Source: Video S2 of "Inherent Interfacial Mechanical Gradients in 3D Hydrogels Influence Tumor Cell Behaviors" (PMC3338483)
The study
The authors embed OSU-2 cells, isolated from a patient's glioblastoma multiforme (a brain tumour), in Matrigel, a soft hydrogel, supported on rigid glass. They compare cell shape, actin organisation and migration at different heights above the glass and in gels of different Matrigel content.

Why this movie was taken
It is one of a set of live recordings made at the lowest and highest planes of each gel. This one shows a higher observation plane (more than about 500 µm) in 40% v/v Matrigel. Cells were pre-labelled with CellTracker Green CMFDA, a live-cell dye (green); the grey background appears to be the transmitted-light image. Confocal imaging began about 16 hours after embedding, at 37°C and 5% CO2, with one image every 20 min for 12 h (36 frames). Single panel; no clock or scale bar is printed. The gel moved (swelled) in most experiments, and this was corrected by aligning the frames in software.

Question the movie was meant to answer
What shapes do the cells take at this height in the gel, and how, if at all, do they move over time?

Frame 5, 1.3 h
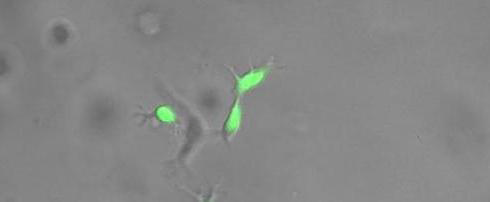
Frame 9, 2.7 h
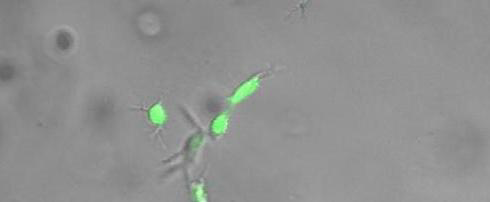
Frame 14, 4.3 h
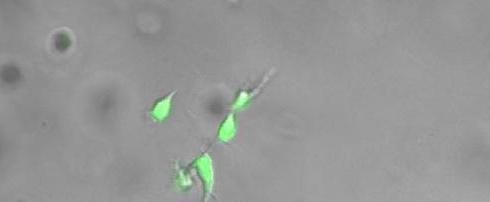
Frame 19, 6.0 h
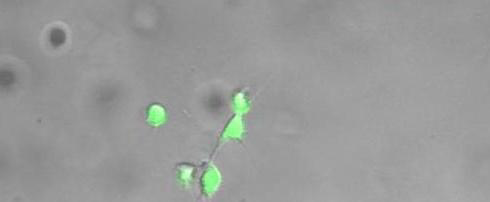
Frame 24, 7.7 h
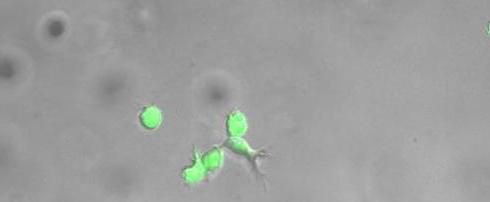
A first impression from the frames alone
One connection appears to survive about 10 h of shape change, near-closure and re-stretching. Seen: a faint link appears by 1.3–1.7 h. It is straight at 4.7–6.7 h, very short at 7.7–9.0 h, and longer again by 11.7 h, when the branched cell tapers into it. It outlasts nearly every free process in view. Inference: cell-anchored processes may be selectively stabilised and bear load, while matrix-anchored ones turn over. Known: tumour microtubes in glioma are long-lived cell links, but their identity cannot be read from this dye. An aligned matrix strand, or serial replacement during the near-contact periods, remains possible.

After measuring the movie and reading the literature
Two tumour cells stay tethered for hours
In one pair of glioblastoma cells in a soft gel, a thin thread or direct contact joins the two cells in essentially every image for about 10 hours while the gap closes and reopens twice, but the images cannot show that it is one thread throughout.

What cannot be shown comes first. No membrane, actin or matrix label and no cutting experiment exist for this recording, so what the link is made of and whether it bears load are untested. The one indirect test of load is mixed: from 7.7 to 11.7 h the linked groups' sideways steps agree (0.69), their vertical steps do not (-0.40), and the first result would not survive correction for six tests.

What is seen concerns one pair of cells in one movie. A thin link or direct contact lies between two glioblastoma cells from about 1.3 h to the end. Its signal exceeds distant background in 32 of 32 frames and every line beside it in 29 of 29 frames where such lines could be placed. The same measure finds a free process in 4 of 4 frames and finds little between unlinked cells. The gap falls to about 8 px, opens to about 24, closes to about 4 and reopens to about 10-18 px, roughly 3-18 um on the scale inferred from Figure 6B. That is two near-closures, one more than first described.

One lasting thread is a stronger claim, and several results go against it. The weakest point is no better than neighbouring lines at 3.0 and 4.3 h. At 4.0-4.7 h a broad arm gives way to a thin line; at 7.3 h two strands are present; then the cells nearly touch for over an hour and the link returns at another angle. Replacement is more likely than single survival at this frame interval.

The suggestion that linked processes are selectively preserved is not supported. Of five free processes followed by eye, four ended earlier but one persisted to the end. In the one comparable pair in four other movies opened, contact was lost within 20 min. A fixed gel strand does not explain a link that turns, but a strand pulled by both cells remains possible, since processes leave marks in the gel.

The source paper plots shape and speed; its Figure 6B shows the field without comment. The behaviour is known: glioblastoma nanotubes form as cells part or pull back an arm, stretch like sticky threads and shorten while staying straight, lasting 41-88 min on average and up to the 6 h filmed. Tumour microtubes last far longer. What is left is one unlabelled pair associated for about 10 h.

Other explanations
1) Serial replacement by two cells that stay close: about 50%, included in the 70% above; favoured by the changes at frames 12-15 and 23-26, not separable at 20 min sampling. 2) Matrix strand or residual track, pulled by both cells or followed by processes: about 17%. For: thin marks stay in the gel after processes retract. Against a fixed strand: the link turns from about 62 to about 20 degrees. A strand dragged by the cells is not excluded. 3) Overlap in projection without true contact: about 10%, chiefly frames 5-6 while C is out of focus. 4) Daughter-cell bridge: about 2%; no division is seen, and none before the recording can be checked. 5) Noise or image artefact: about 1%, given 29 of 29 side-line medians. Dye passage cannot be judged: C turns green from frame 7 as it comes into focus, and link-axis green is at most about 10, consistent with spill.

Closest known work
Nearest: PMC10931022 (passages opened). Live U87 and LN229 glioblastoma cells: nanotubes arise when cells part, or when a cell pulls back an arm that touched a neighbour; they act like 'sticky threads', stretch to breaking, and shorten yet stay straight as cells return. Mean lifetimes 88 +/- 60 min (n = 234) and 41 +/- 30 min (n = 85); maximum recorded 360 min, equal to the 6 h movie length; tubes disappear when cells come together. A nanotube in Matrigel is shown as a z-stack, curved. Left as new: only a longer apparent association (about 10 h, n = 1, unlabelled) through two near-closures in 3D gel. PMC9030013 (passages opened): mesothelioma cells on fibres; contact, docking, stretching, breakage. PMC7226329 (passages opened): review; glioma tumour microtubes last hours to over 100 days, so 10 h is ordinary for that class. PMC12916726 (passages opened): stable long glioma fibres in culture, used as migration tracks. PMC10598779 (opening in search results only): GFAP in glioblastoma nanotubes.

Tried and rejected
Scanning frames 1-3 for an earlier link: dominated by cell-edge shading, so onset is uncertain by a few frames; frame 4 has a possible faint precursor. First positive control missed the upper cell's front process because its endpoints were wrong (2.9); re-placed on the process it is found in 4 of 4 frames (medians 12-24, minima 6.5-11.3). Random far-background control: kept, but judged too lenient near cells and replaced by side lines. Green dye as link identity: rejected as spill. Co-motion as proof of tension: rejected, since the y steps do not agree. Free-process lifetimes were judged by eye only.

